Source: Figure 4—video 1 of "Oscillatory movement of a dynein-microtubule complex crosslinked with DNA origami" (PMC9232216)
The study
The authors build a simplified in vitro model of part of a cilium or flagellum from purified pieces: taxol-stabilised microtubules made from porcine brain tubulin, outer-arm dynein extracted from Chlamydomonas flagella, which bridges pairs of microtubules, and rod-shaped DNA origami (about 84 nm long) attached to the microtubules through immotile mutant kinesin heads and flexible linkers. They test how the complex is built and how it behaves when given ATP.

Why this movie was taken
It tests the effect of adding the DNA rods. Preformed dynein-microtubule-DNA-origami complexes were adsorbed to a glass surface in solution containing caged ATP, which a UV flash converts to usable ATP. Fluorescence microscopy, single grey-scale panel; the microtubules carry rhodamine and appear bright. Dynein and DNA rods are not labelled. Recorded at 400 ms per frame; the printed clock runs from 0 to 17.6 s. Scale bar 5 µm. The time of the UV flash is not stated.

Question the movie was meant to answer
What, if anything, do the microtubules in these complexes do after ATP is released, when DNA rods are present?

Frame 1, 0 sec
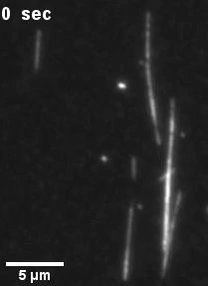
The system is a stripped-down piece of a cilium: microtubules paired by outer-arm dynein, with DNA rods as passive links between them. In an axoneme, each dynein holds one doublet by its tail while its ATP-driven heads bind, swing and release on the neighbour, walking toward the minus end so that the doublets shear. Nexin links and the basal anchorage restrain that shear and help turn it into bending. Here the DNA rods, held on by immotile kinesin heads that should keep their grip in ATP, may play the restraining part. The experiment asks whether released ATP makes the microtubules slide, bend, separate or do nothing.

For now the complex appears assembled. The longest bundle, about 15 µm, is brightest along its middle and lower stretch and dimmer at its ends, as expected where two or more rhodamine microtubules overlap. One microtubule splays from it at a shallow angle near its lower end, and a short one crosses it midway. Dimmer, separate filaments nearby are probably mostly single microtubules. Without ATP, dynein should hold its partners in rigor, but dynein and rods are unlabelled, so the crosslinks are inferred. One frame cannot show whether the flash has occurred or whether anything is moving.

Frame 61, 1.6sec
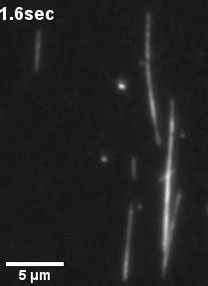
The complex stays locked over these 1.6 s. Within the main bundle, the step from bright overlap to dimmer ends stays in place, the side microtubule keeps its shallow angle and its junction, and the short crossing microtubule does not travel. Chlamydomonas outer-arm dynein can move microtubules at micrometres per second in other in vitro assays, so active, unrestrained sliding should have displaced an end by well over a micrometre. Here any relative shift is below about 0.1–0.2 µm.

The simplest reading is that usable ATP has not yet been released and dynein is still bound in rigor. Restraint by the DNA rods or by attachment to the glass would look the same, so this stillness does not yet show that the rods block sliding. At 1.6 s everything, including isolated spots, softens and shifts very slightly together, which points to a focus or stage disturbance rather than dynein force; whether it coincides with the flash cannot be told.

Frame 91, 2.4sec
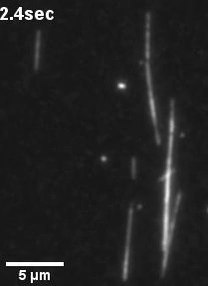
The complex remains locked for another 0.8 s, with no sign that dynein is doing mechanical work. The overlap steps in the main bundle, the crossing microtubule and the free end of the side microtubule all keep their places relative to one another. Sharpness partly returns across the field and the remaining tiny shifts are shared with isolated spots, which supports the earlier reading of a focus or stage disturbance.

The dim tail beyond the bundle's lower bright segment lines up with the side microtubule, so it is probably that same filament continuing past the end of the others rather than a separate bundle end. If dynein bridges this contact, it would be a useful place to look for shear: sliding should change the tail's length or move the side microtubule's free end, and neither happens here. Dynein in rigor before ATP release is still the simplest explanation, but restraint by the rods or the glass is not excluded.

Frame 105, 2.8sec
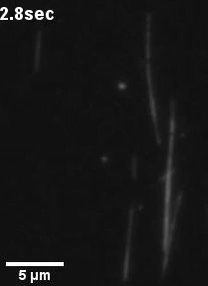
The dynein-bridged complex still holds its arrangement. The overlap steps, the crossing microtubule, and the side microtubule's free end and tail keep their relative places, with only a shared shift below about 0.1 µm, so there is no sign of shear or separation yet.

The rhodamine signal drops several-fold within one 400 ms frame in bundles, single microtubules and isolated spots alike, so this is a change in illumination or exposure rather than tubulin loss: depolymerising microtubules would shorten from their ends. The dimming may well mark the UV flash, if excitation was interrupted to deliver it, but the frames cannot prove that. If so, the flash came after the softening at 1.6 s, and the stillness until now is the pre-ATP rigor state.

Caged ATP typically photolyses within tens of milliseconds, and ATP binding quickly releases dynein heads from microtubules. Unrestrained dynein should therefore reveal itself within the next frame or two; continued stillness would favour restraint by the rods or the glass.

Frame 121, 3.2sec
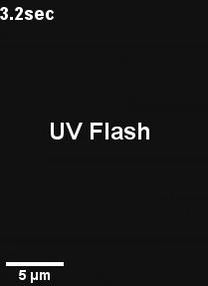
ATP is now being released around the complexes: the movie labels 3.2 s as the UV flash, so dynein passes here from rigor into a state where it can cycle. In outer-arm dynein generally, ATP binding to a head's motor ring weakens the grip of its stalk on the neighbouring microtubule; hydrolysis and rebinding then reset it for a power stroke, while the tail should stay attached. The immotile kinesin heads are expected to keep the DNA rods in place.

None of this can be seen yet, because rhodamine signal is absent everywhere, surely from interrupted imaging rather than microtubule loss. The dimming at 2.8 s was therefore probably excitation being cut just before the flash. The earlier stillness is best read as the pre-ATP baseline and says nothing about restraint by the rods. Any movement during this blind frame can only be inferred by comparing overlap steps, free ends and curvature with the 2.8 s arrangement.

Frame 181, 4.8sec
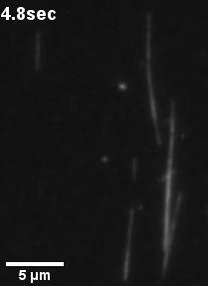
The dynein-bridged complex comes through the flash essentially intact, with no large-scale sliding or separation. The main bundle is still about 15 µm long, with its short microtubule crossing midway and the side microtubule leaving at a shallow angle beside a dim lower tail. Rhodamine signal returns along the filaments, confirming that the blackout was not tubulin loss; the remaining dimness is probably imaging or a fade between clips.

The blind period lasted about 1.6 s rather than a single frame, and exactly when ATP appeared within it is unknown. It was long enough to matter: in the authors' companion movie of complexes without DNA rods, whose flash label starts at the same clock time, one microtubule has already slid roughly 3 µm out of its bundle by 4.8 s. Nothing comparable has happened here. The rods could hold the microtubules together while dynein pulls. Glass attachment, too little ATP, inactive motors or opposing dynein teams in this particular bundle would also fit. Small shifts or reversible bending during the blackout remain possible, so the coming frames are the real test.

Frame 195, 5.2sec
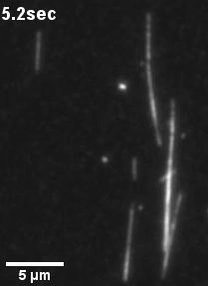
The complex still neither slides nor bends, although about 2 s have passed since the labelled flash. With rhodamine signal fully back, the ends of the bright overlap, the crossing microtubule, and the side microtubule's free end and lower tail all lie where they did at 4.8 s, to within about 0.1-0.2 µm. Filaments and isolated spots brighten together, so this is recovery of imaging, not added microtubules or tighter bundling.

Dynein binds ATP and completes a cycle in well under a second in other assays, so slow chemistry alone is becoming a weak explanation for the delay. Dynein may be cycling but producing less shear than the rods allow, since their kinesin heads should hold on in ATP and flexible linkers could absorb small displacements. Yet too little local ATP, inactive motors, opposing dynein teams or adhesion to glass would look the same. The intact contacts show only that this assembly has survived so far, not which element holds it.

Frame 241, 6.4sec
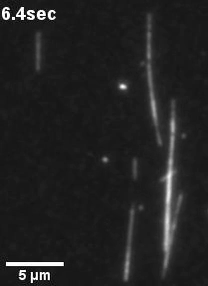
The complex again shows no shear, bending or separation, now about 3.2 s after the flash label first appeared. The overlap steps, the crossing microtubule, the side microtubule's splay and the lower tail keep their relative places throughout. The only clear displacement within it, about 0.05 µm, is shared with isolated spots, so it is drift. With imaging uninterrupted over this interval, a slide-and-return cycle slower than about a second and larger than 0.1-0.2 µm should have shown, although smaller or faster strain could be missed.

The lone microtubules do not all behave alike. The one only about 2 µm long neither jitters nor swivels, as a free filament in solution would, so it is probably stuck to the glass. The one farthest from the bundle, about 3.5 µm long, tilts by about 2°, its upper end leading, after holding its angle to within about 0.5° before the flash. Having no partner in view, it is probably loosely held and pivoting, either thermally or because stray dynein on the glass tugs on it. Adhesion therefore seems uneven. If the bundle is held firmly, dynein could be pulling against the surface as well as the rods, so its stillness does not single out the rods. If the flash was local, its ATP may also be diffusing away.

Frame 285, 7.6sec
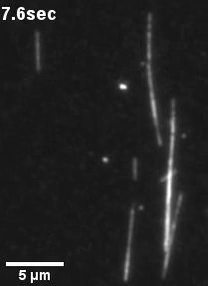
A first small rearrangement appears inside the dynein-bridged complex, about 4.4 s after the flash label first appeared. Roughly 2 µm inside the bundle's upper end, beside the long neighbouring filament, a short bright stretch probably marks where another microtubule ends. Its outer edge, steady to within a few hundredths of a micrometre until about 6.8 s, now lies about 0.1 µm closer to the bundle tip. The lower overlap end, the crossing microtubule, and the side microtubule's splay and tail stay within about 0.05 µm, so the whole bundle is not shearing. Slow, restrained sliding of one filament could produce this, but so could a slightly splayed end settling against its partner. Rods and dynein are unlabelled, so I cannot say which.

Outside the bundle, the lone microtubule farthest from it tilts by another 2-3°, its upper end shifting sideways about 0.13 µm while nearby spots stay put. With no partner in view, it is pivoting about loose surface contacts, thermally or pulled by stray dynein on the glass. Adhesion evidently varies between filaments, and how tightly the bundle itself is held remains unknown.

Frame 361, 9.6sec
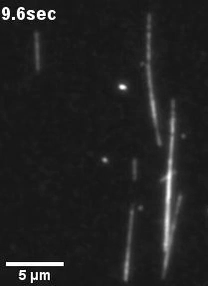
The dynein-bridged complex still shows no large-scale work, now about 6.4 s after the flash label first appeared, but the small change near its upper end persists. The outer edge of the bright stretch beside the long neighbour has crept to about 0.2 µm from its pre-flash place, and that stretch is slightly dimmer while the lattice beyond it is brighter, as if one filament end were being drawn or laid out toward the tip. The lower overlap end, the crossing microtubule, and the side microtubule's free end, junction and tail do not follow: their shifts stay within a few hundredths of a micrometre.

This window covers many expected dynein cycles, if ATP is still present. A creep of tens of nanometres per second is far slower than the roughly 0.5-5 µm/s at which microtubules slide out of rod-free bundles in the authors' companion movie. If dynein drives it, something holds it back heavily; settling of a loosely attached end would look the same. Motors blocked by a linkage could also strain DNA tethers by tens of nanometres, below what can be resolved. The distant lone microtubule reached its greatest tilt near 8.4 s, about 7° from its starting angle, and has begun to swing back, which favours pivoting over steady directed pull.

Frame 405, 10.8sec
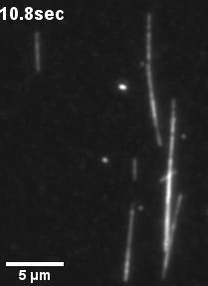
The dynein-bridged complex finishes a small internal shift about 7.6 s after the flash label first appeared, without any wider sliding, bending or loss of contacts. The outer edge of the bright stretch near the upper end now lies about 0.25 µm from its pre-flash place and has hardly moved since about 10 s. The stretch itself has lost roughly a tenth of its rhodamine signal, more than the neighbouring lattice, while the part just beyond it has gained, so an internal filament end has probably been displaced toward the tip. The lower overlap end, the crossing microtubule and the lower tail stay within about 0.05 µm. Short sliding that then stalls would fit dynein pulling against a linkage, but passive settling of a splayed end is not excluded.

The steadiness of the side microtubule's free arm is informative. A taxol-stabilised microtubule held only at the junction, with about 4.5 µm free, should waver thermally by roughly 0.1-0.2 µm at its tip, yet its mean position varies by only about 0.02 µm. It is therefore probably also held by the glass, although averaging within each exposure hides much of such motion. Surface adhesion thus remains a serious rival to the DNA rods as the restraint.

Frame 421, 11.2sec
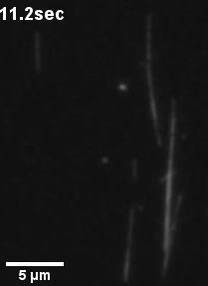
The dynein-bridged complex still holds its arrangement about 8 s after the labelled flash. The main bundle keeps its length and course, the crossing microtubule stays at its junction, and the side microtubule's free end and lower tail have not shifted detectably, though the weak signal now hides changes much below 0.2 µm.

Rhodamine signal falls several-fold within one 400 ms step in bundles, single microtubules and isolated spots alike, so this is again a change in imaging, not microtubule loss. The same drop came just before the labelled flash at 3.2 s, so a second UV pulse is probably about to be delivered, though nothing here confirms it.

A second pulse would be a useful test, because fresh ATP would give any still-active dynein another chance to cycle. Continued stillness would weaken spent ATP as the explanation, leaving restraint by the rods or glass, opposing dynein teams or inactive motors. Movement would show that the complex is not permanently locked.

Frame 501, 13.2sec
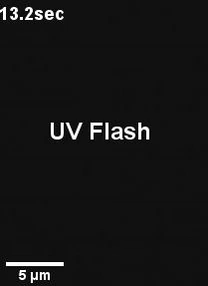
A second release of ATP is probably under way around the complexes: the UV-flash label runs from 11.6 to 13.2 s, which supports the pulse suspected at 11.2 s. Dynein's response cannot be seen, because rhodamine signal is absent throughout. The same blackout accompanied the first flash and the filaments reappeared afterwards, so this is interrupted imaging rather than microtubule loss.

ATP diffuses roughly 100 µm in the 8–10 s since the first flash, so if the UV spot was small, much of that ATP has probably spread away while fresh caged ATP diffused in. Dynein that had fallen back into rigor could then detach and cycle again. The label gives neither the pulse's exact timing nor its dose.

The arrangement at 10.8–11.2 s is now the baseline, including the displaced edge of the bright stretch near the bundle's upper end. A further shift there, or a changed free end or splay, would suggest renewed or dose-dependent motor work, while an unchanged layout would show only no lasting displacement during the blind interval.

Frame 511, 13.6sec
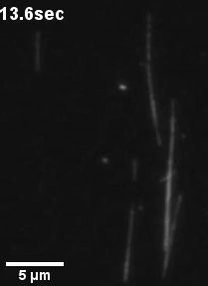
The dynein-bridged complex comes through the second labelled UV flash still assembled, with no lasting slide, bend or separation that can be resolved. As rhodamine signal returns, the main bundle is still about 15 µm long and nearly straight. The crossing microtubule sits at its midpoint, and the side microtubule keeps its 4.5–5 µm arm and dim lower tail. The signal is weak, so shifts below about 0.2 µm could be missed, as could any movement that reversed while imaging was interrupted.

A repeat pulse without a response makes spent ATP a weaker explanation, provided enough caged ATP remained to be converted. Dynein may be cycling or stalled against the DNA rods, but glass adhesion, opposing dynein teams and inactive motors in this bundle could look alike. The rod-free companion movie, also of glass-adsorbed complexes given a UV flash, helps here: microtubules there slide out by micrometres. The assay can therefore release usable ATP, drive active dynein and overcome adhesion. That favours the rods as the restraint, although it is a different field and cannot show that this bundle's motors are active. The next fully lit frames will test for a delayed response.

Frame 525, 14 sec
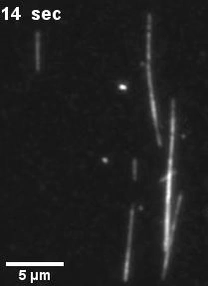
The dynein-bridged complex shows no response in the first well-lit view after the second labelled flash, 0.8 s or more after fresh ATP was probably released. The bright overlap ends at the same place, the crossing microtubule keeps its site and angle, and the side microtubule's free end and junction stay put to within about 0.1-0.2 µm. The lower tail looks slightly longer only because its faint end is now visible. Rhodamine signal rises in bundles, lone microtubules and isolated spots alike, so imaging has recovered and no microtubules have been added.

The sharper view strengthens the 13.6 s reading that no lasting slide occurred. It also shows no new gaps or shortened ends, so UV exposure has not visibly broken the filaments. The contacts have outlasted two pulses that should weaken dynein's grip, as expected if ATP-insensitive kinesin-held rods bridge the microtubules, but glass adhesion or dynein that never released would preserve them equally well.

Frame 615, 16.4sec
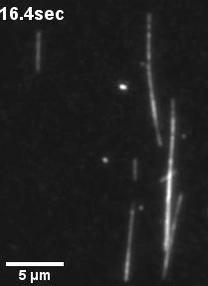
The dynein-bridged complex remains locked for roughly 3 s after the second labelled flash, so no delayed sliding, bending or peeling apart has appeared. The bright overlap, the crossing microtubule, and the side microtubule's free end, junction and tail hold their relative places to within about 0.1 µm. The edge near the upper end that crept outward after the first flash does not move further. The small drift of the complex is shared with isolated spots.

In frayed axonemes, doublet pairs in ATP can repeatedly bend apart and rejoin; nothing like that is visible here. The authors' other movies show that rod-bearing complexes can move when one end is free: microtubules in one such complex shear and part into a loop after UV flashes. Rods alone therefore need not silence dynein, and attachment along the whole length may add to the stillness here. Microtubules tethered by 84 nm rods could still shear by tens of nanometres, too little for this microscope to resolve.

The distant lone microtubule swings back by about 3° between 14 and 14.8 s, near its starting lean, then wavers by 1–2°. This is well above its roughly 0.5° scatter before the first flash, so it is loosely attached, and glass adhesion is uneven.

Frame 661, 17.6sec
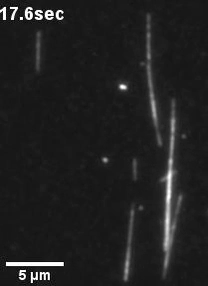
The dynein-bridged complex ends the recording still locked, about 4.4 s after the second flash label was last seen. The main bundle's overlap steps, the crossing microtubule, and the side microtubule's arm and lower tail hold their places. Wavering of filament ends by less than 0.1 µm comes and goes between frames, so I read no motor work into it. The distant lone microtubule wavers by 1–2° with no net tilt.

The long neighbouring filament keeps its gentle bend. A free taxol-stabilised microtubule this stiff should spring straight in well under a second, so surface adhesion, or less likely built-in curvature, probably holds its shape. Its brighter lower stretch suggests a second overlapping microtubule, so it may not be single, as first supposed.

Across two ATP releases, then, the complex shows no sliding out, bending or separation, only a stalled internal shift of about 0.25 µm after the first. Rod-free complexes in the companion movie slide by micrometres after their flash, so rods restraining dynein-driven shear is now the favoured explanation. Strong adhesion or inactive motors in this particular bundle remain possible, because rod-bearing complexes with one free end do bend and shear elsewhere in the study.

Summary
Outer-arm dynein bridges microtubule pairs by its tail on one side and its ATP-driven heads on the other. Cycling heads should shear the pair, while DNA rods, held by immotile kinesin heads, should act as passive links. Dynein and rods are unlabelled, so both are inferred here. From 0 to 2.8 s, before the first flash label, the complex stayed still, as expected for dynein in rigor. UV flashes are labelled from 3.2 to 4.4 s and from 11.6 to 13.2 s, when the rhodamine signal was blanked. After each, the roughly 15 µm bundle reappeared with the same crossing microtubule, side arm and lower tail, and kept this layout to the end. The one exception was inside the bundle: between about 7 and 10 s, the outer edge of a short bright stretch near its upper end crept about 0.25 µm toward the tip, then stopped and did not resume after the second flash. Dynein had time for many cycles but produced no large displacement. The rods may have held the microtubules against it, or dynein may not have been pulling.

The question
After ATP release, the microtubules in this complex did almost nothing: no sliding out, bending or separation, and apart from that small internal shift no displacement beyond about 0.1 µm. The key comparison is 0 s with 7.6, 10.8 and 17.6 s; 14 and 16.4 s rule out a delayed response within about 3 s of the second flash. Motion reversed during the blackouts, or shear of tens of nanometres, would be missed. Why they stayed still is partly answered by the authors' rod-free movie: glass-adsorbed bundles whose flash label starts at the same clock time slid by micrometres, at roughly 0.5–5 µm/s. In another study, 1 mM ATP drove microtubules out of bundles built with wild-type Chlamydomonas outer-arm dynein at about 35 µm/s (PMC11496786). Rods restraining dynein is therefore the favoured reading. It is not proven for this bundle: rod-bearing complexes with one free end bend or shear in the authors' other movies, so attachment along the length may contribute, and motor activity here was not measured.

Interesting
First, the distant lone microtubule pivots. It held its angle to about 0.5° before the first flash, turned by about 7° by 8.4 s, then swung most of the way back by 14.8 s, fastest after the second flash. I am confident of the motion. Loose, point-like attachment is the probable reason it can move; whether heat or stray dynein on the glass drives it is unknown, and one filament cannot settle it. Track its angle in buffer without ATP and on better-blocked glass.

Second, the creeping edge near the bundle's upper end could be restrained sliding that stalls, or a splayed filament end settling onto its partner. The shift exceeds the measurement scatter several-fold, but its cause is uncertain. Speckle-labelled or end-labelled microtubules would show whether a whole filament moved. Separately, the long neighbouring filament keeps its bend throughout; surface adhesion probably stores this strain, which release by flow or laser cutting would test.

Third, nearly all the filaments lie almost parallel, while the crossing microtubule does not. Flow during adsorption probably aligned them, which leaves polarity within the bundle unknown; mixed polarity could set dynein teams against each other. My confidence is moderate for flow and low for opposition. Polarity-marked microtubules and cryo-electron tomography of dynein orientation would test this.

